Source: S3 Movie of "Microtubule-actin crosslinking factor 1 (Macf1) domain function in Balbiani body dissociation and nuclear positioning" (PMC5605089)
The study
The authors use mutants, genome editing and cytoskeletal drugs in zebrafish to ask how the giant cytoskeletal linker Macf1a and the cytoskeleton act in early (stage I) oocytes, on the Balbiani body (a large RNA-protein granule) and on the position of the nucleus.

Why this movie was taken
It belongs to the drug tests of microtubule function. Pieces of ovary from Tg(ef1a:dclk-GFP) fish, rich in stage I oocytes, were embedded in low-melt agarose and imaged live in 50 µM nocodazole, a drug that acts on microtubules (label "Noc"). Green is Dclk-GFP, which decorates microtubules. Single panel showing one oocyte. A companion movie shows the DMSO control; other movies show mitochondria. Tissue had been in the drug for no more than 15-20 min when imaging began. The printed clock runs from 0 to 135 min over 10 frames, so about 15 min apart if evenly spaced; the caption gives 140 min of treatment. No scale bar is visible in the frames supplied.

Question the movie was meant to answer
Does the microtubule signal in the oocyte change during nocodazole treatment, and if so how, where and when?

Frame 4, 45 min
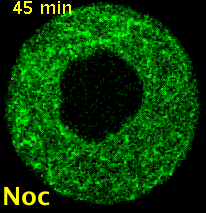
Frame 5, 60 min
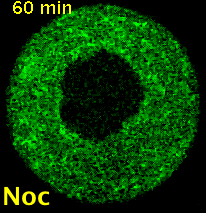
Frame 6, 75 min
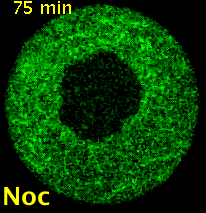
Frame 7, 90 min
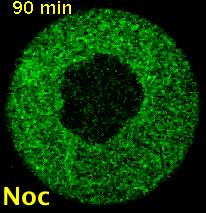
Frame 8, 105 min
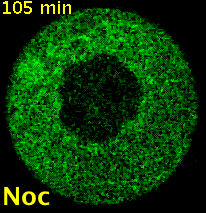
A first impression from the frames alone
One compact cortical patch becomes distinct and persists while the rest of the array becomes uniform. A bright zone on one flank is distinct from 60 min, strengthens to about 105 min and keeps its place to 135 min. Soluble reporter should spread within one interval, so something there holds signal. It could be drug-resistant polymer, reporter bound to or trapped in the Balbiani body, or autofluorescence of a stressed, mitochondria-rich Balbiani body. If it is the Balbiani body, its contrast may have been masked by the mesh and only revealed by the drug, or the body may recruit freed Dclk. Dclk partitioning into this amyloid-like granule would be new, but it is a guess without a marker.

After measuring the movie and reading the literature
Bright patch is the oocyte's Balbiani body
In one egg cell treated with nocodazole, the green spot that stands out as the microtubule mesh fades is very probably the Balbiani body, as the paper's own two-colour figure shows without comment; why it brightens was not tested.

The tests that would settle the cause (a dye-free Dclk-GFP oocyte, a non-transgenic control, FRAP, a tubulin stain) cannot be run here, and everything below concerns one oocyte.

The patch is real. In 6 of 6 frames from 60 min on, the brightest smoothed spot in the cytoplasm lies at the same place. Its disc mean climbs from 105 to 167 display units while other discs at that depth average 86-101, and contrast grows from z 1.0 to above 4. It is smooth, not fibrous. The first reader's timing was about right: faint at 45 min, distinct at 60, flat after roughly 105.

It is very probably the Balbiani body. The paper's MitoTracker movie under nocodazole appears to show the same oocyte turned by a quarter. With that turn, the patch falls on the Balbiani body, with matching distance from the centre (0.80 vs 0.81 radii) and diameter (0.27 in both). Against this, a mirrored fit of the nuclear outline scores higher (0.54-0.60 vs 0.42-0.47) and would miss the Balbiani body, and fine texture does not choose between them. The nuclear offset and, by eye, the bright nuclear rim in Fig 4M favour the turn. Fig 4M' then shows a yellow Balbiani body at 120 min, meaning green on red. The marker the first reader wanted is thus already in the paper.

Why it brightens is untested. Unmasking alone is too little, because the signal itself rises, although an early core excess suggests some green was there from the start. MitoTracker bleed-through is a serious rival: dye was present and cytoplasmic red grew from 66 to 106. A saturated red blob outside the oocyte leaves almost no green, and the saturated Balbiani body in DMSO is no greener than peers for 80 min. But that control also gains late, to 1.5 times peers, though within noise, and display contrast limits both tests. Nuclear signal also rises (2 to 31 units) and its profile shrinks, so background and focus changes may add.

The text does not discuss the overlap. It says microtubules are not enriched in the Balbiani body, with acetylated ones in 10 of 25 oocytes. Cold-treated tissue (Fig 4Q) has a yellowish Balbiani body, but the untreated one (4P) is orange too, and a 10 h EMTB-3GFP panel shows no obvious green excess. Searches found no report of a microtubule reporter gathering there.

So the patch is genuine, and pictured but undiscussed in its own paper. Recruitment of freed Dclk is a possible, unproven reading.

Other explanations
(1) Pure unmasking of a constant Bb signal. For: a central excess at 0-30 min (142 in the core vs about 100 around). Against: patch rises 105 to 167 while peers stay at 86-101. About 10% alone, but likely contributes. 
(2) MitoTracker bleed-through or autofluorescence. For: Fig 4M shows MitoTracker in the oocyte imaged; S4 cytoplasmic red rises 66 to 106 with the Bb saturated throughout; the DMSO Bb also gains about 17 units late; late green and red correlate weakly at the matching angle (about 0.2), though other angles reach 0.29. Against: the saturated red blob outside the oocyte has almost no green at its registered place (0-1.0 units); the saturated Bb in DMSO is no brighter than peers for the first 80 min. Not decisive: display clipping and unknown channel settings. About 30%. 
(3) Focus drift of the Bb into the plane. For: nuclear profile shrinks. Against: Bb in S4 is present, saturated and of like size from frame 1. About 8%. 
(4) Drug-resistant microtubules. For: paper saw acetylated tubulin in the Bb of 10/25 oocytes. Against: smooth texture, rising intensity. About 10%. 
(5) Noise: rejected, 6 of 6 frames at one site.

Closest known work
Nearest: PMC5605089 (source, opened): same reporter, drug and structure; Fig 4M' pictures the overlap. Left as new: only the time course and size of the green rise, in one oocyte; its cause is untested. PMC4704784 (opened at passages): zebrafish ovary, 80 min nocodazole, EMTB-3GFP microtubules lost; earlier oocytes, and no reporter retention in a mature Bb in the passages read. PMC2924321 (opened at passages): acetylated microtubules uniform in wild-type stage I oocytes; no depolymerisation. PMC10984276 (opened at passages): medaka microtubule dome precedes the Bb and leaves a small remnant after nocodazole; earlier stage, polymer. PMC6049948 (opened by word search): references only. No paper found reports a microtubule reporter concentrating in the Bb after depolymerisation; the search covers open PMC titles and abstracts only.

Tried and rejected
Red-green texture correlation to fix the orientation: rotated peak 0.18 at 87 degrees, mirrored peak 0.21 at 250 degrees, not decisive. First bleed-through sample used a wrong blob position on the cell edge; redone outside the cell at the measured position. DMSO peer-disc comparison gave a late Bb excess (ratio 1.53 and 1.49 at 120-140 min, z 1.3-1.5); the change is 17 units against a null of sd 13 and maximum 44, inside a greener shell, so it is neither a repeat nor a clean negative. Fig 4M could not be loaded as data, so its match to S3 is by eye.

